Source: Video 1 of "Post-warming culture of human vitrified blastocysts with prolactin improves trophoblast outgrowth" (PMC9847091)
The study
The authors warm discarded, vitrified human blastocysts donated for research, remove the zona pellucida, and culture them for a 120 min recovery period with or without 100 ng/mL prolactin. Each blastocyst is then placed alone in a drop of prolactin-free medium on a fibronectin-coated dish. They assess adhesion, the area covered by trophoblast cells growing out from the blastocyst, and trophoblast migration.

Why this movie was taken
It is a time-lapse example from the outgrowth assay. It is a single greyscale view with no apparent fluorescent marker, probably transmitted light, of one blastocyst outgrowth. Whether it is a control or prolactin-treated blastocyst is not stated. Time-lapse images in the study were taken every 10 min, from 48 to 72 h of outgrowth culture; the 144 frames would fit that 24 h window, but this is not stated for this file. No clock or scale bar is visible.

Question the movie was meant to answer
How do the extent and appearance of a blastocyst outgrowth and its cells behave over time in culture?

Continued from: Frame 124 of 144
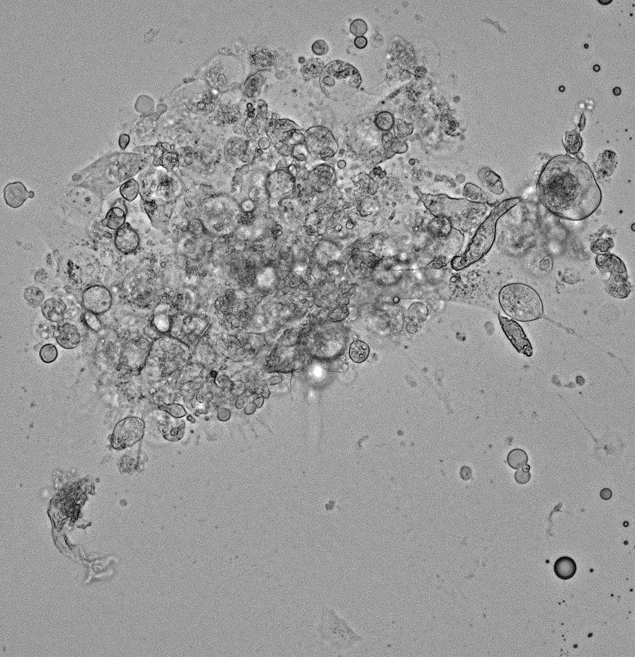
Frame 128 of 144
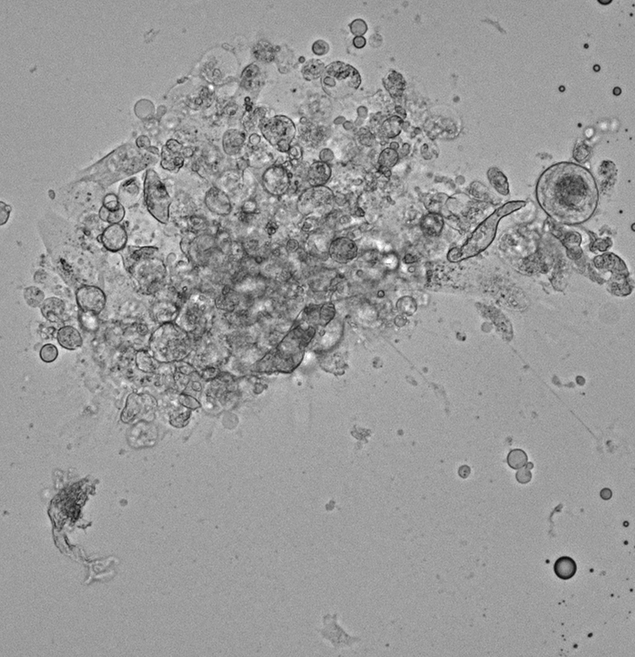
Membrane failure now overtakes cells that had survived their own contraction. On the right flank, the oval cell loses its outline at the start and leaves pale granules, and its fibre is no longer distinct at the end. The dark spindle beside it follows one frame later. A separate fibre still runs from the spindle's granular remnant to the dish, so adhesion can outlast a cell's integrity. Lysis fits, probably after energy or volume control fails. The swollen cell above, by contrast, wobbles and then becomes almost perfectly round, still intact with its granules central.

Contraction continues in cells with intact surfaces. The taut upper-right margin releases midway, and its trophoblast gathers into rounded bodies. On the left a sharp-edged, lens-shaped cell draws up, and the dark lower-border fold lengthens into a compact ridge. The granular sphere beside that fold disappears as a similar body appears farther out, pales and collapses to debris, suggesting detachment followed by rupture.

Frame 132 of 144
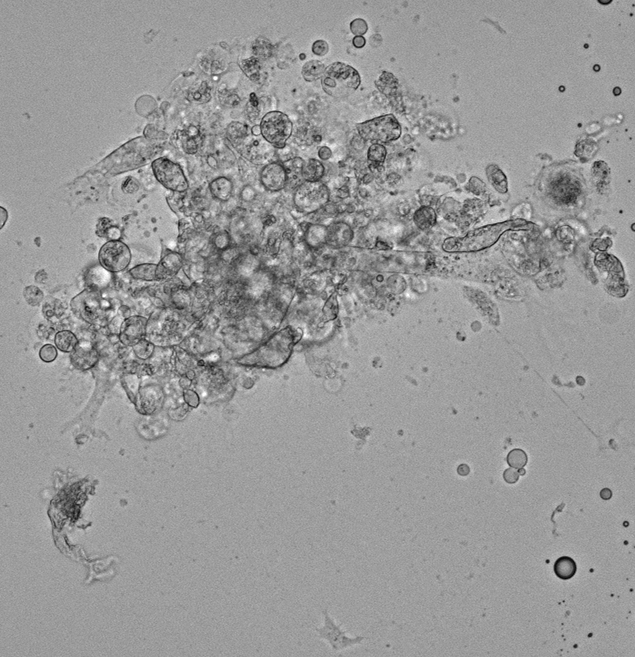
The swollen right-flank cell finally loses its surface, completing the path from contraction through swelling to probable lysis. Its sharp rim is gone one frame into the interval, while the dark granules stay centred in a pale halo that then barely changes. That abrupt switch fits membrane rupture after failed volume control, with cytoskeleton or adhesion probably holding the contents in place; a burst blister over an already collapsed cell would look similar.

Living-looking trophoblast keeps contracting. On the left flank the lens-shaped cell folds, then shortens into a smooth oval by the third step. As it does, the sheet below it parts from the crowded centre, and a clear, concave-edged gap opens and persists, so cell contacts or adhesions are failing inside the sheet again. At the upper right, loose trophoblast gathers early into a triangle, then a compact polygon. The lower-border ridge shortens into a tight fold. Far below it, the patch left by the fan-footed process darkens and draws into a spiky shape with tapered arms, so it may be a contractile fragment of cytoplasm rather than inert residue. Late on, fine strands span between centre and right flank, suggesting tension across that bridge.

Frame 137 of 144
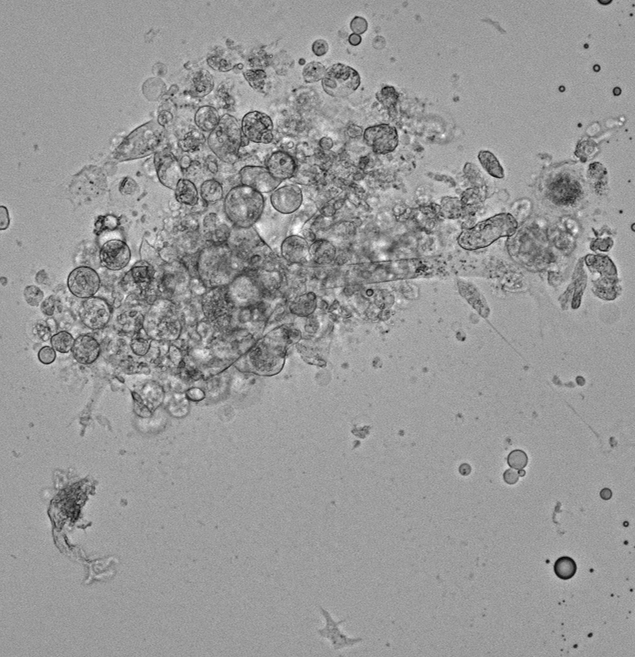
Tension and swelling now break up the interior of the outgrowth. Just above the crowded centre, trophoblast bulges into a dome by mid-interval, then becomes a large, smooth sphere one frame later. Another sphere sits beside it as a clear, taut-edged gap opens below them. That sequence fits contacts failing under actomyosin tension, with released cells rounding up and perhaps taking in water; fluid blisters would look similar. Rounded bodies also multiply on the left, but I see no convincing division.

The margin keeps recoiling. The long right-flank cell steadily draws in its tail and becomes bean-shaped, and the upper-left spindle shortens, leaving a granular patch where its tip had spread. The lower-border fold rounds out from its angular shape. Between centre and right flank, the strands I noted now border a tapered cord, supporting tension across that bridge. The remnant's long fibre ends with no visible middle stretch, probably broken or too thin to see.

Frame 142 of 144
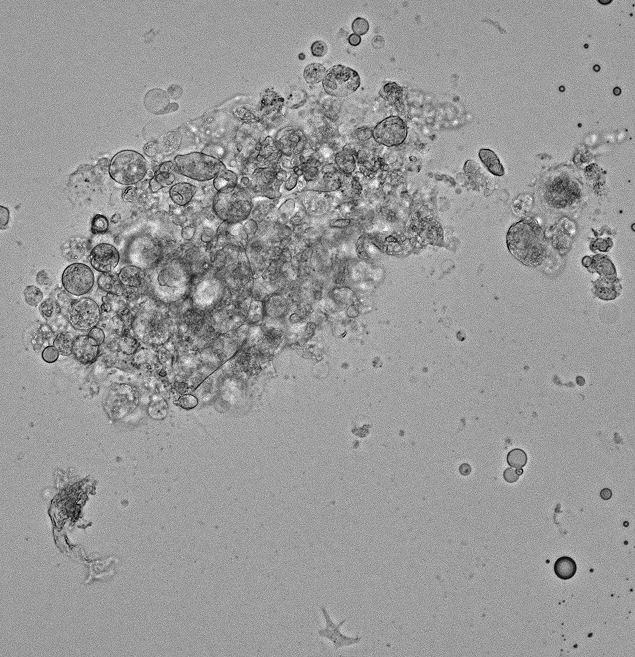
The trophoblast bridge finally gives way, splitting the outgrowth in two. Its taut cord survives until the last step, then vanishes, leaving a folded stub on the central mass. The rounded granular body already gathering on the right flank shifts and sharpens at the same step, and the granular spindle remnant below is gone. Such sudden rearrangement at both ends supports the tension I inferred there. Earlier, within the first two frames, the bean-shaped right-flank cell disappears in a single step; rupture or detachment fits better than further contraction.

The upper margin also collapses early: trophoblast pulls inward over two frames, briefly leaving a fan of retraction fibres on the fibronectin, then settles behind a thin, taut edge. The upper-left spindle first stretches toward the mass, then rounds into a sphere as its anchor or tether apparently releases. This inward movement closes the internal gap, so openings made by contraction need not persist. The adjoining spheres lose their separate outlines, through crowding, deflation or rupture. Bright, defocused bodies in the centre suggest that recoiled cells are piling up, reversing the flattening of early outgrowth.

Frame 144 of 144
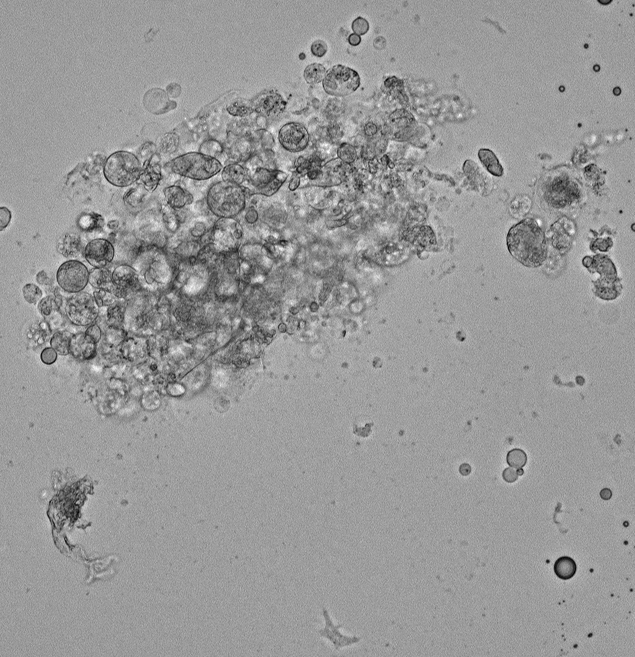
The central mass is losing its remaining hold on the dish and is dragged away from the isolated right flank, which stays still. It does not slide as a rigid block: over the two steps the centre and lower border shift several times farther than the left-flank spheres, and the upper mass barely moves. That gradient fits trophoblast freed on the broken side being drawn up against parts that still grip. The lower-right margin draws in and blurs, probably because trophoblast there has peeled up out of focus. The fine strand near the lower border travels with the mass, so it joins cells to each other rather than to fixed fibronectin. Spindle and star-shaped remnants beyond the border don't move, showing how adhesion can outlast the cells' connections.

In the upper mass one cell sharpens into a sphere, while a neighbour on the upper right loses its crisp outline, through deflation, rupture or lifting. The large right-flank body remains intact.

Early uneven spreading has thus ended in retraction, swelling and fragmentation. With treatment unstated and one embryo, this can't be credited to prolactin; declining viability, culture or imaging stress remain possible.

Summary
In early implantation, trophoblast must grip matrix through integrins, spread by actin-driven protrusion and balance that grip against actomyosin tension. Integrins and actomyosin are inferred here, since nothing is labelled. If frames are 10 min apart, the movie covers about 24 h. This embryo begins as a thin, attached sheet around a crowded centre and spreads unevenly, its detectable area growing by roughly a fifth by about frame 37 (6 h). That area then holds until about frame 97 (16 h), although cells within it are already failing: local retraction and blebbing by frame 55 (9 h), and rounding and rupture by frame 73 (12 h). The balance then tips. Margins recoil by frame 95 (16 h), cells tear apart at frames 102–115 (17–19 h), and retraction fibres mark anchors that outlast the cells' grip. Some released cells swell and lose their outlines (frames 118–132, 20–22 h), probably through lysis. At frame 142 (23.5 h) the last bridge breaks, and the central mass, now thick and rounded, begins to shift. The final area is about 30% below the starting area.

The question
The movie answers this partly. For this one embryo, outgrowth extent rises, plateaus and then falls; the size of the rise depends on how faint an edge is counted, but the order does not. Appearance changes from flat trophoblast to rounded, swollen or granular bodies around a piled-up mass. Outgrowth area can therefore mislead if read once, because the broad sheet at frame 85 contains cells already failing. Cell death is probable but unmarked, cell identities are uncertain, and I saw no convincing division. With no scale bar, clock, stated treatment or comparison embryo, the movie cannot show whether prolactin changes adhesion, spreading or migration, or whether this collapse is typical.

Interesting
First, large spheres in the sheet end in two ways. Those in the lower centre vanish at frames 76–78 without obvious wreckage, while a large left-flank sphere loses its rim at frame 102 and leaves a disc of granules. The first may be fluid blisters, if trophoblast still pumps fluid as trophectoderm does (in mouse, through Na+/K+-ATPase; PMC3162003), and the second a ruptured cell. Confidence is moderate to low, since rounded cells could respread. Ouabain and confocal imaging with a fluid-phase dye would test this.

Second, one right-flank body contracts, bulges, swells around a central granular clump (frame 121), then abruptly loses its rim between frames 128 and 129. Failed volume control and lysis fit. I am fairly sure of the sequence but only moderately of the cause. Propidium iodide, annexin V and caspase reporters could separate lytic from apoptotic death; reduced light exposure would test phototoxicity.

Third, a faint patch stranded below the outgrowth at frame 112 darkens and draws into a spiky, star-shaped body between about frames 126 and 138, while nearby dish drops keep constant contrast, so focus alone is an unlikely cause. It may be a contractile cell or a fragment of cytoplasm left by the broken process. Confidence is moderate. Nuclear and actin dyes, with myosin inhibition, would decide.

